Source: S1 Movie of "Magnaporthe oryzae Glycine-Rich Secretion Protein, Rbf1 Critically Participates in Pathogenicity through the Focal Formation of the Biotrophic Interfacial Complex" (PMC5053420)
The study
The authors examine RBF1, a gene of the fungus Magnaporthe oryzae that encodes a putative secreted protein. They ask when and where it is expressed, where its protein goes, and what it does during infection of rice. The fungus forms an appressorium on the plant surface, from which it pierces the cell wall and grows invasive hyphae inside host cells.

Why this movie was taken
To follow RBF1 promoter activity over time in living tissue. Fungus carrying RBF1p::GFP (GFP driven by the RBF1 promoter, with RBF1 itself intact) was inoculated onto the inner epidermis of an excised rice leaf sheath. The single greyscale panel shows GFP fluorescence, which reports promoter activity rather than the location of the Rbf1 protein; the plant carries no label. Each frame is a projection of a confocal z-series, taken every 20 min from 18 h after inoculation for 26 h. No clock is printed. Scale bar 20 µm.

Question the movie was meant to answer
Does RBF1 promoter activity change as the fungus infects the tissue, and if so, when and in which fungal cells?

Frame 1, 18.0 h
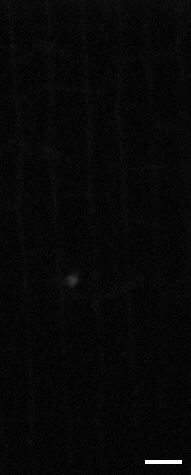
A single rice blast fungus sits on the epidermis of an excised rice leaf sheath, at or near the moment of host entry. In this pathogen, a spore germinates and forms an appressorium, a melanised dome that builds enough turgor to drive a narrow penetration peg through the plant cell wall. The peg then widens into invasive hyphae, which stay wrapped in a plant-derived membrane while they fill the first living cell, and later cross into its neighbours. Fungal proteins secreted during this growth can help suppress host defence, so the timing of their gene expression matters.

Here GFP reports when the RBF1 promoter is active. Because GFP takes time to mature and then persists, its brightness will lag behind switching on and, even more, switching off.

At 18 h the reporter is weak and confined to one compact body about 7–8 µm across, the size expected of an appressorium, with no hypha visible from it. The promoter therefore seems to be at a low level, although some of this glow could be autofluorescence. A peg or unlabelled young hypha could also be present unseen. The long rice cells appear only as faint outlines, probably wall autofluorescence. The dim oblique streaks, similar to one another and spaced along the cell files, are probably slanted end walls rather than parts of the spore or germ tube. The fungus sits close to one end of a cell about 18 µm wide.

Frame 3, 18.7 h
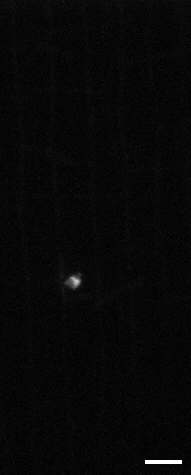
The fungus is now ramping up the RBF1 promoter while still in its appressorium-sized body. Reporter fluorescence there stays near its starting level at 18.3 h, then climbs sharply by 18.7 h, to roughly three to four times its earlier peak. The rice walls do not brighten measurably, so the rise belongs to the fungus and is hard to explain as autofluorescence or a detector change. Because GFP must be made and mature before it shines, transcription probably increased some tens of minutes earlier, around or before the start of the movie.

No invasive hypha is visible, so induction precedes any obvious growth in the host cell, although a penetration peg or a small hypha beneath the appressorium could be hidden in the projection. That possibility matters. The promoter of another effector gene, PWL2, is barely active in appressoria that have not yet penetrated, and strong in those with only a short hypha beneath them (PMC8035637). RBF1 could follow the same rule, but this movie cannot show entry itself.

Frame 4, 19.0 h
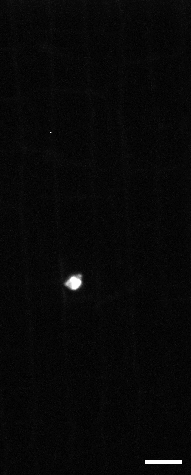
The fungus keeps driving the RBF1 promoter hard, and GFP is accumulating faster than it is lost. In 20 minutes its fluorescence goes from moderate to saturating in the main body, so the true rise is larger than the frame can show. The outline hardly changes, which points to new GFP filling an existing cell rather than to growth.

The extra GFP also makes two dimmer parts easier to see: a tapered side toward the neighbouring rice wall and a small knob on the opposite side. Both were already faintly present at 18.7 h, so neither is clearly a new outgrowth. The knob could be the remnant of the germ tube junction or a very young hypha beneath the appressorium; this projection cannot separate them.

Strong induction thus still precedes any recognisable invasive hypha, which fits a gene switched on around penetration, though entry itself is not visible. The adjacent rice wall may now begin to glow just beside the fungus. It does so no earlier than the fungal GFP, so scattered light is as likely as a wall response.

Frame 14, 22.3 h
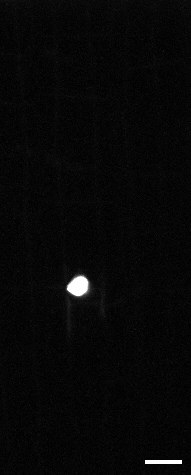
The fungus keeps its RBF1 promoter active or at least retains abundant GFP, yet still sends no recognisable hypha across the host cell. By 19.7 h GFP saturates the whole body, swallowing the dim taper and knob, and the outline then broadens only slightly to about 12 µm and is steady from about 21 h. Much of this apparent enlargement is probably glow from a brighter cell; a primary hypha swelling beneath the appressorium could add to it but stays hidden. Saturation also means that promoter activity may have risen, levelled off or begun to fall unseen.

The rice cell's walls change more slowly. The nearer wall brightens over about 20–25 µm, mainly to one side of the fungus, and the opposite wall becomes distinct by about 21.3 h. A transverse wall joining them, about 9 µm from the centre of the fungal body, also shows; it is probably one end of the invaded cell. More distant walls stay faint. The nearer wall is still brightening after the fungal outline has levelled off, which fits a local defence response such as phenolic deposition. Light scattered from so intense and saturated a source could still contribute.

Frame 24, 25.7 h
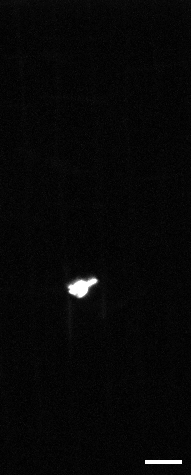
The fungus now begins visible outgrowth, probably as an invasive hypha crossing the first rice cell. Its body changes little until about 23.3 h, then small lobes show toward the nearer wall at 24.0 h and a bump forms on the opposite side by 24.7 h. Between 25.0 and 25.7 h that bump becomes a blunt process about 3 µm wide, reaching some 4–5 µm beyond the body toward the far wall, at roughly 6 µm/h. Tip-directed wall and membrane delivery would produce such polarised growth, though the projection cannot prove it lies inside the cell.

The new process is as saturated as the body. It may transcribe from the RBF1 promoter itself, or receive GFP flowing in with the cytoplasm. The body meanwhile narrows slightly and shows a dimmer patch, perhaps a vacuole or departing cytoplasm; less glow could also have unmasked the lobes. The flanking walls brighten no further and the nearer one dims slightly, so a spreading defence response gains no support.

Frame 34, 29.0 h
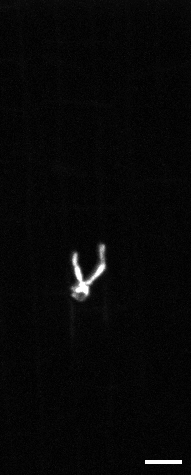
The fungus is colonising the first rice cell with two invasive hyphae, moving its GFP-bearing cytoplasm out of the appressorium. The first hypha reaches the far flanking wall by about 26.7–27.0 h, then turns and grows along it. A second buds at 26.7–27.3 h and bends parallel to the nearer wall. Both grow away from the near end of the cell, and both tips later advance about 7 µm/h. Turning at both walls instead of crossing them strongly supports growth inside the host cell, with the walls probably guiding the tips.

Meanwhile the dim patch widens into a rimmed disc about 7–8 µm across, matching the appressorium. It is probably emptying or filling with vacuole, while the brighter part beside it, from which both hyphae arise, is probably the primary hypha that lay hidden beneath it.

The reporter also drops below saturation, and the newest part of the first hypha is dimmer. GFP synthesis may no longer keep pace with expanding volume, through dilution or falling RBF1 promoter activity; bleaching could contribute.

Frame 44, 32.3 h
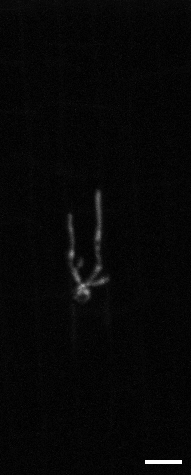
The fungus is spreading faster through the first rice cell while its RBF1 reporter fades. The first hypha's tip speeds up after 30 h from about 5 to 10 µm/h, and the second's from 4 to about 7 µm/h, both still running along the cell's length. A third branch leaves near the primary hypha around 30.0 h, reaches the far wall by 31.3 h and barely advances afterward. At 32.3 h a small faint body beside the second hypha is probably another branch.

The second hypha's rounded 30.0 h tip stays in place as a brighter node after a thinner tip grows from it, so growth there was probably remodelled, perhaps near a future septum.

GFP falls throughout the fungus, fastest around 30.0–31.3 h, even in older segments that are not widening. The loss looks too large for dilution alone, while wall glow is nearly steady, which argues against a focus or detector change. RBF1 promoter activity has probably dropped, with GFP turnover or bleaching removing existing protein; the transcriptional fall would have begun earlier.

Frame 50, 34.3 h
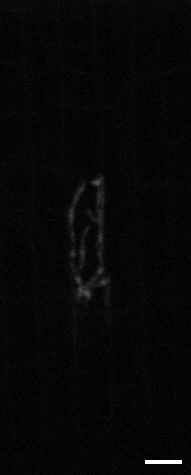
The fungus is now filling the first rice cell by branching more than by extending. The first hypha stops lengthening by about 33.0–33.3 h at the level of a faint, slanted end wall, roughly 70 µm from the transverse wall near the appressorium, then puts out a short knob sideways along it. The second hypha keeps advancing at roughly 10 µm/h and curves inward near the same level. Neither is seen crossing, so the end of the cell probably blocks both.

The small body noted at 32.3 h proves to be a branch, as its link to the second hypha's base becomes visible; it grows along the cell at about 10 µm/h. The third branch, stalled at the far wall, turns back along that wall from about 33.7 h and extends some 9 µm toward the nearer end. Another branch buds from the side of the first hypha at 34.0 h and reaches about 7 µm by 34.3 h. The first hypha's distal part also broadens, possibly beginning to become bulbous.

RBF1 reporter fluorescence keeps fading in old and new hyphae alike, while the flanking walls do not dim. The young branches emerge faint, so fresh growth alone does not restore strong promoter activity.

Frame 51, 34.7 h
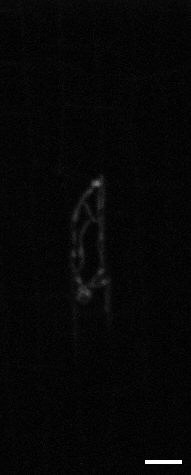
The fungus has drawn several invasive hyphae together inside the first rice cell, and one distal site may be regaining RBF1 reporter. The second hypha's distal part swings inward by several micrometres as its tip reaches the first hypha's knob, beside the slanted end wall. This sideways movement of an existing segment suggests bending under mechanical load as well as tip growth, perhaps as the tip pushes against that wall. The first hypha's side branch extends about 4 µm to meet the second hypha, while the branch from the second hypha's base reaches that side branch at about 11 µm/h. These meetings could be contacts, or even fusions, but the projection cannot exclude crossings at different depths. The third branch, running back along the far wall, nears the opposite end of the cell.

The knob brightens clearly, while most other hyphae stay dim or fade further. Overlapping tips or gathered cytoplasm could explain this; local reactivation of the RBF1 promoter, perhaps linked to an attempted wall crossing, is also possible. Continued brightening would support renewed expression. No hypha is visible beyond the cell yet.

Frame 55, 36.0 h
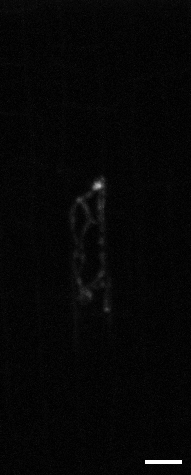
The fungus is concentrating RBF1 reporter at two distal ends of its network, one at each end of the first rice cell, while most older hyphae keep fading. The knob where the first two hyphae meet, against the slanted end wall, brightens and widens slightly but does not advance. A second focus appears by 35.0 h at the tip of the third branch, about 15 µm back along the far wall from its bend. It lies at the corner with the opposite end wall and stays in place for an hour.

A bright focus with no visible crossing hyphae weakens simple overlap as the cause and favours local RBF1 promoter reactivation, although gathered cytoplasm could look the same. Stalled, bright tips at both ends of the cell could be preparing to cross into neighbours, but no hypha emerges yet. A pause here has precedent: in other infections, the hyphae that crossed first had lain against the wall for over an hour after the host vacuole ruptured (PMC8248803). Host viability is not reported here.

Older hyphae become beaded, probably through vacuoles excluding GFP. The second hypha kinks outward by about 2 µm where the side branch meets it, mainly by 35.0 h, suggesting attachment or pushing between the hyphae.

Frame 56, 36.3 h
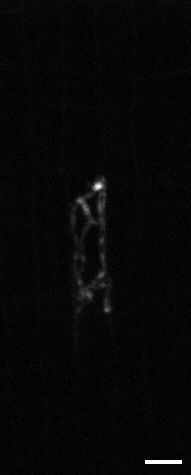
The fungus reverses its long reporter fade in this interval, most clearly in compartments near its stalled ends; total reporter roughly doubles in 20 minutes. The distal 8–9 µm of the first hypha's side branch brightens together with the node where it meets the second hypha, while the rest of that branch rises less. The bright stretch ends abruptly, as a septum would make it, so one hyphal compartment may be making new GFP or holding more of it.

The knob brightens further and the focus beside the far wall also gains signal, but neither advances. The older hyphae recover slightly too. The rice walls change far less than the fungus, so a focus or detector shift explains little of this, and redistribution alone would not raise the total. Local RBF1 promoter reactivation therefore gains support, though cytoplasmic flow may still shape where the signal sits.

A faint process now reaches about 5–6 µm from the primary hypha region toward the corner between the near wall and the closer end wall, opposite to the main direction of growth. It is probably a new branch, or one previously too dim to see. No wall crossing is visible.

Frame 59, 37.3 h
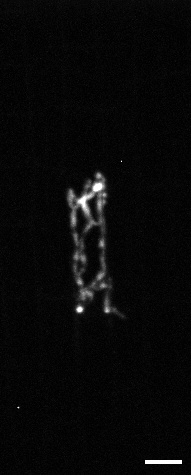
The fungus now enters the neighbouring cell file while its RBF1 promoter comes back on. The stalled focus beside the far wall puts out a short stub by 37.0 h, and by 37.3 h a thin hypha reaches about 8 µm obliquely past that wall, advancing near 14 µm/h, as fast as the fastest earlier tip. Its dimness suggests cytoplasm is still entering, or that its own expression has yet to register.

Reporter rises throughout the network, at least sixfold in total since 36.0 h and most in the knob and side branch, while rice wall glow does not. Redistribution or a detector shift cannot easily explain this, so renewed GFP synthesis is now the best reading. Much of the rise precedes the visible crossing, and GFP maturation would put transcription earlier still, though a hidden peg could already have pierced the wall.

The faint process toward the near wall ends in a compact focus, at the corner with the closer end wall, that saturates by 37.3 h, perhaps another tip preparing to cross. Near the knob, two short fingers and a beyond-knob bud also emerge or brighten. High reporter at stalled tips before crossing suggests RBF1 is induced again for the next invasion.

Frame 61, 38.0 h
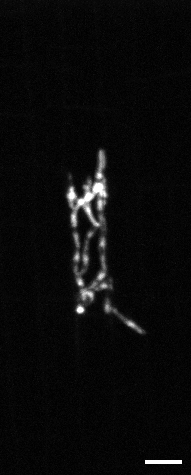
The fungus is now leaving the first rice cell at several points and entering neighbours, and the sites that lit up earlier are the ones sending out hyphae. The oblique hypha keeps advancing at about 20 µm/h and reaches some 21 µm past the far wall, almost the full width of the neighbouring cell. Its parent stalk and exit focus dim by 38.0 h while a bright stretch appears behind its tip, so cytoplasm is probably moving forward; its GFP therefore need not all be made there.

The bud beyond the knob becomes a straight hypha, extending about 12 µm in 40 minutes past the slanted end wall. A faint thread also emerges from the second hypha's outer finger at that wall by 38.0 h, just as the finger's base saturates. The projection cannot show the pegs themselves.

Reporter also rises in the bridge between the knob and side branch, now separate saturated swellings. Bright sites preceding outgrowth strengthen the case for renewed RBF1 promoter activity around cell-to-cell invasion, although the near-wall focus stays saturated without emerging. The PWL2 promoter is likewise re-induced when hyphae move into adjacent living cells (PMC8035637).

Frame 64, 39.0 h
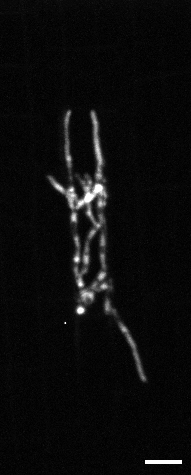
The fungus is now colonising its neighbours with four fast, mostly unbranched hyphae, probably drawing cytoplasm from the sites that lit up first. The outer finger's thread lengthens about 35 µm in an hour and the hypha beyond the knob about 21 µm. Both run on from the slanted end wall where growth had stalled. A fourth hypha leaves the same finger by 38.3 h and reaches about 13 µm, probably crossing the near wall.

The oblique hypha accelerates from about 20 to 32 µm/h. Its tip stops moving outward on reaching the neighbour's far wall and runs lengthwise along it, while its older shaft swings sideways by up to 10 µm. That fits a hypha loose inside a cell lumen, sliding its tip along a wall it does not cross.

The finger base loses saturation as its two hyphae fill, so GFP is being redistributed, diluted or no longer replaced. The knob stays saturated, perhaps through continued RBF1 promoter activity. The near-wall focus remains bright without outgrowth, so a bright site need not precede prompt crossing.

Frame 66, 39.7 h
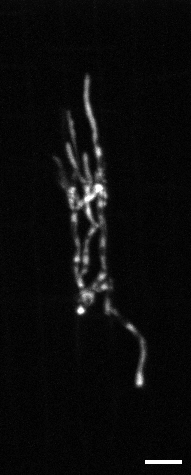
The fungus shifts its growth between branches: some invading hyphae stall while others take over. The two short fingers beside the knob extend into long hyphae, one at about 28 µm/h and the other accelerating from roughly 12 to 24 µm/h. The bridge they arise from loses saturation, so it is probably supplying their cytoplasm. The hypha beyond the knob holds about 30 µm/h and keeps a bright plug behind it.

The oblique hypha's tip almost stops at the neighbour's end wall, then widens and brightens, while its shaft bows sideways by about 5 µm against the far wall. Continued tip growth against the end wall would buckle it this way. The bright tip resembles those that stalled before earlier crossings, fitting renewed RBF1 promoter activity, although accumulated cytoplasm could explain it.

The outer finger's two hyphae dim strongly and blur, and both swing inward by 39.7 h. The longer one stops at a transverse wall that spans several epidermal files and so probably belongs to the cell layer beneath. Growth into that deeper layer, or movement beyond the z-series, could explain the dimming; cytoplasm may also have withdrawn. It need not mean promoter shut-off.

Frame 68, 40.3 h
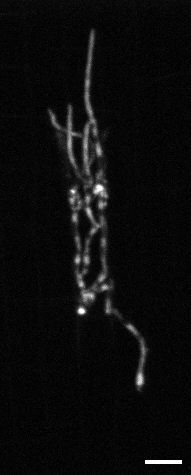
The fungus is pouring cytoplasm from its older compartments into hyphae that are probably growing through neighbouring cells. The bridge's bright reporter first gathers into one compact spot, then drops sharply by 40.3 h, while the two hyphae arising there lengthen at roughly 25–32 µm/h without becoming brighter. Drainage and dilution explain this better than promoter shut-off alone. The hypha beyond the knob speeds up to about 36 µm/h, and one of the two bridge-derived hyphae bends to meet it, although contact is uncertain in projection.

One of the outer finger's hyphae reappears brightly, its tip swung outward by about 9 µm and its shaft sharply bent by 40.3 h. If this is the same hypha, movement in and out of the z-series explains its earlier dimming better than leakage. Its partner blurs away.

The stalled oblique tip grows a narrow, dim extension of about 2 µm at 40.3 h, possibly the start of another crossing. The knob and near-wall focus stay saturated, so RBF1 promoter activity may persist there.

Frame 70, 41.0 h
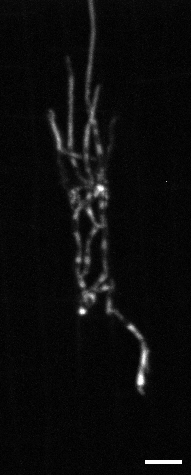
The fungus is sustaining fast invasion away from the first cell while probably rebuilding RBF1 promoter activity in the stalled oblique hypha. That hypha's shaft and tip brighten towards saturation while its dim supply stalk and most older hyphae do not, favouring local GFP synthesis over inflow. Its bright part starts abruptly, as behind a septum or vacuole. Its tip extension barely lengthens at the end wall, but a side branch grows about 5–8 µm back along the shaft from the bend, possibly bypassing the barrier.

The hypha beyond the knob advances at about 39 µm/h and leaves view; one bridge hypha accelerates to 37–40 µm/h. The other passes the knob hypha and diverges, so their meeting was a crossing rather than a tip fusion. A further hypha, faint and blurred, becomes distinct on the far side of the knob from 40.7 h, curving outward past the far wall for some 20 µm.

The outer finger loses its bright focus, suggesting drainage or lower expression. Its reappeared hypha keeps its tip at the deeper transverse wall as its elbow shifts back about 10 µm, consistent with growth against an obstacle. The knob and near-wall focus stay bright.

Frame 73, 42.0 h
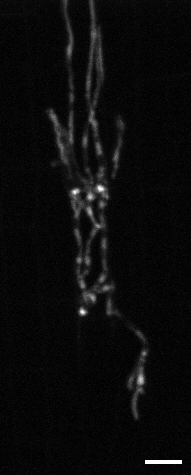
The fungus restarts the stalled oblique hypha, and that hypha's bright reporter falls as it does. Its tip is nearly still until 41.3 h, then crosses the level of the end wall and accelerates to about 30 µm/h by 42.0 h, while a short side branch persists beside it. The shaft behind dims strongly and the new hypha emerges dim, so stored cytoplasm is probably feeding growth. Dilution explains part of the loss; lower RBF1 promoter activity or bleaching could add to it.

The outer finger's base does the opposite, nearly doubling to near saturation by 42.0 h as a neighbouring focus near the bridge also brightens. The knob barely changes, so this is local, through either renewed expression or returning cytoplasm. The faint hypha beyond the far wall brightens several-fold too, first along its shaft. Renewed expression there is possible, but movement into the z-series could look the same.

The bent hypha loses its crosswise segment by 41.7 h with its tip still fixed, and may be folding. One bridge hypha leaves view at about 40 µm/h; the other slows from 35 to 28 µm/h. Dark gaps in their trailing parts suggest vacuolation.

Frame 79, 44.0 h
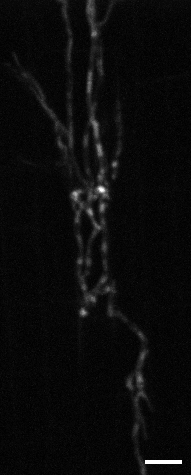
The fungus is carrying its invasion on by a new round of branching, while RBF1 reporter falls in most sites but rises briefly in one long hypha. The outer finger's bent hypha restarts: a thinner tip leaves its blunt end by 42.3 h, runs outward at about 30 µm/h until 43.0 h, pauses, and is forked by 44.0 h. A narrow exit from a stalled, swollen end at a faint wall junction fits another crossing. A thin, dim hypha also appears sideways from the near wall by 42.7 h.

The oblique hypha advances near 30 µm/h, slows, and leaves view by 43.3 h; fresh branches then sprout near its old stall site at the end wall.

In the central hyphal bundle, a stretch beyond the next end wall brightens at 42.7 h, saturates by 43.0 h as a side branch appears there, and fades again by 43.7 h. Segments nearer the knob brighten next. This backward sequence fits cytoplasm moving toward the knob; local RBF1 promoter activity or overlap is also possible.

The hypha beyond the far wall peaks at 42.3 h, becomes beaded and slowly extends. The outer finger base, the bridge focus and the near-wall focus fade; the knob stays bright. Expression thus looks episodic, strong around first entry and again near cell-to-cell spread, rather than constant.

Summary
The rice blast fungus enters a rice cell from an appressorium, fills it with invasive hyphae, then spreads outward. GFP reports RBF1 promoter activity with a lag. The reporter is weak in an appressorium-sized body at 18.0–18.3 h, climbs by 18.7 h and saturates from 19.0 h, hours before a hypha becomes visible at about 24–25.7 h. By 29.0 h two hyphae run along the cell's flanking walls; the first stops at the slanted end wall by 33.3 h, and they branch and meet. Reporter fades from about 29 h, fastest at 30.0–31.3 h, to roughly a quarter of its total by 35.7 h. It returns first at tips stalled against the two ends of the cell (34.7–36.0 h), then throughout the network, rising at least tenfold by 39 h. From 37.0–38.0 h several of these sites send fast, thin hyphae past the cell's walls, while their stores of GFP partly drain. Later hyphae stall, brighten and restart or branch in turn. By 44.0 h most of the network has dimmed, though the knob stays bright.

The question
Yes: RBF1 promoter activity probably changes in two phases. It is induced in the appressorium or hidden primary hypha around first entry (18.0, 18.7 and 19.0 h), falls as hyphae fill the first cell (29.0–34.3 h), and returns mainly in hyphal ends at the cell's margins before and during spread (36.0–39.7 h). Rice wall glow stays nearly flat through the later fall and the return, so focus or detector changes do not explain them. The promoter of another effector gene, PWL2, is known to follow a similar two-peak course (PMC8035637). The movie answers the promoter question only partly: saturation hides the first peak, stable GFP blurs switching off, and cytoplasmic flow or bleaching can mimic local changes. Faint wall autofluorescence shows hyphae beyond the first cell, but not the moment of entry or crossing, nor whether host cells are alive. This is one infection site.

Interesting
1. Tips advance at about 4–14 µm/h in the first cell but often 20–40 µm/h after leaving it. Hyphae may switch to a thinner, faster form, or meet less resistance. The speed change is clear; its cause is unknown. Tracking many sites with plant membrane and viability markers would test this.

2. The near-wall focus, at a corner of the first cell, saturates by 37.3 h and dims after about 42 h, yet shows no outgrowth through 44.0 h. It could be a failed crossing, blocked by host defence or lacking a suitable wall site, or simply a swollen branch. I am moderately sure that it stays put, not why. Callose staining and a plasmodesmata marker would help.

3. The oblique hypha stalls at the neighbouring cell's end wall at about 39.3–39.7 h, its shaft bows and its tip swells and brightens, then it restarts beyond that wall after 41.3 h. Contact with a wall may trigger RBF1 expression, but this is speculative: the hypha beyond the knob passed the next end wall without an obvious pause. Destabilised, nuclear-targeted GFP with a constitutive red reporter, in hyphae grown against artificial barriers, would separate promoter induction from cytoplasm pooling.

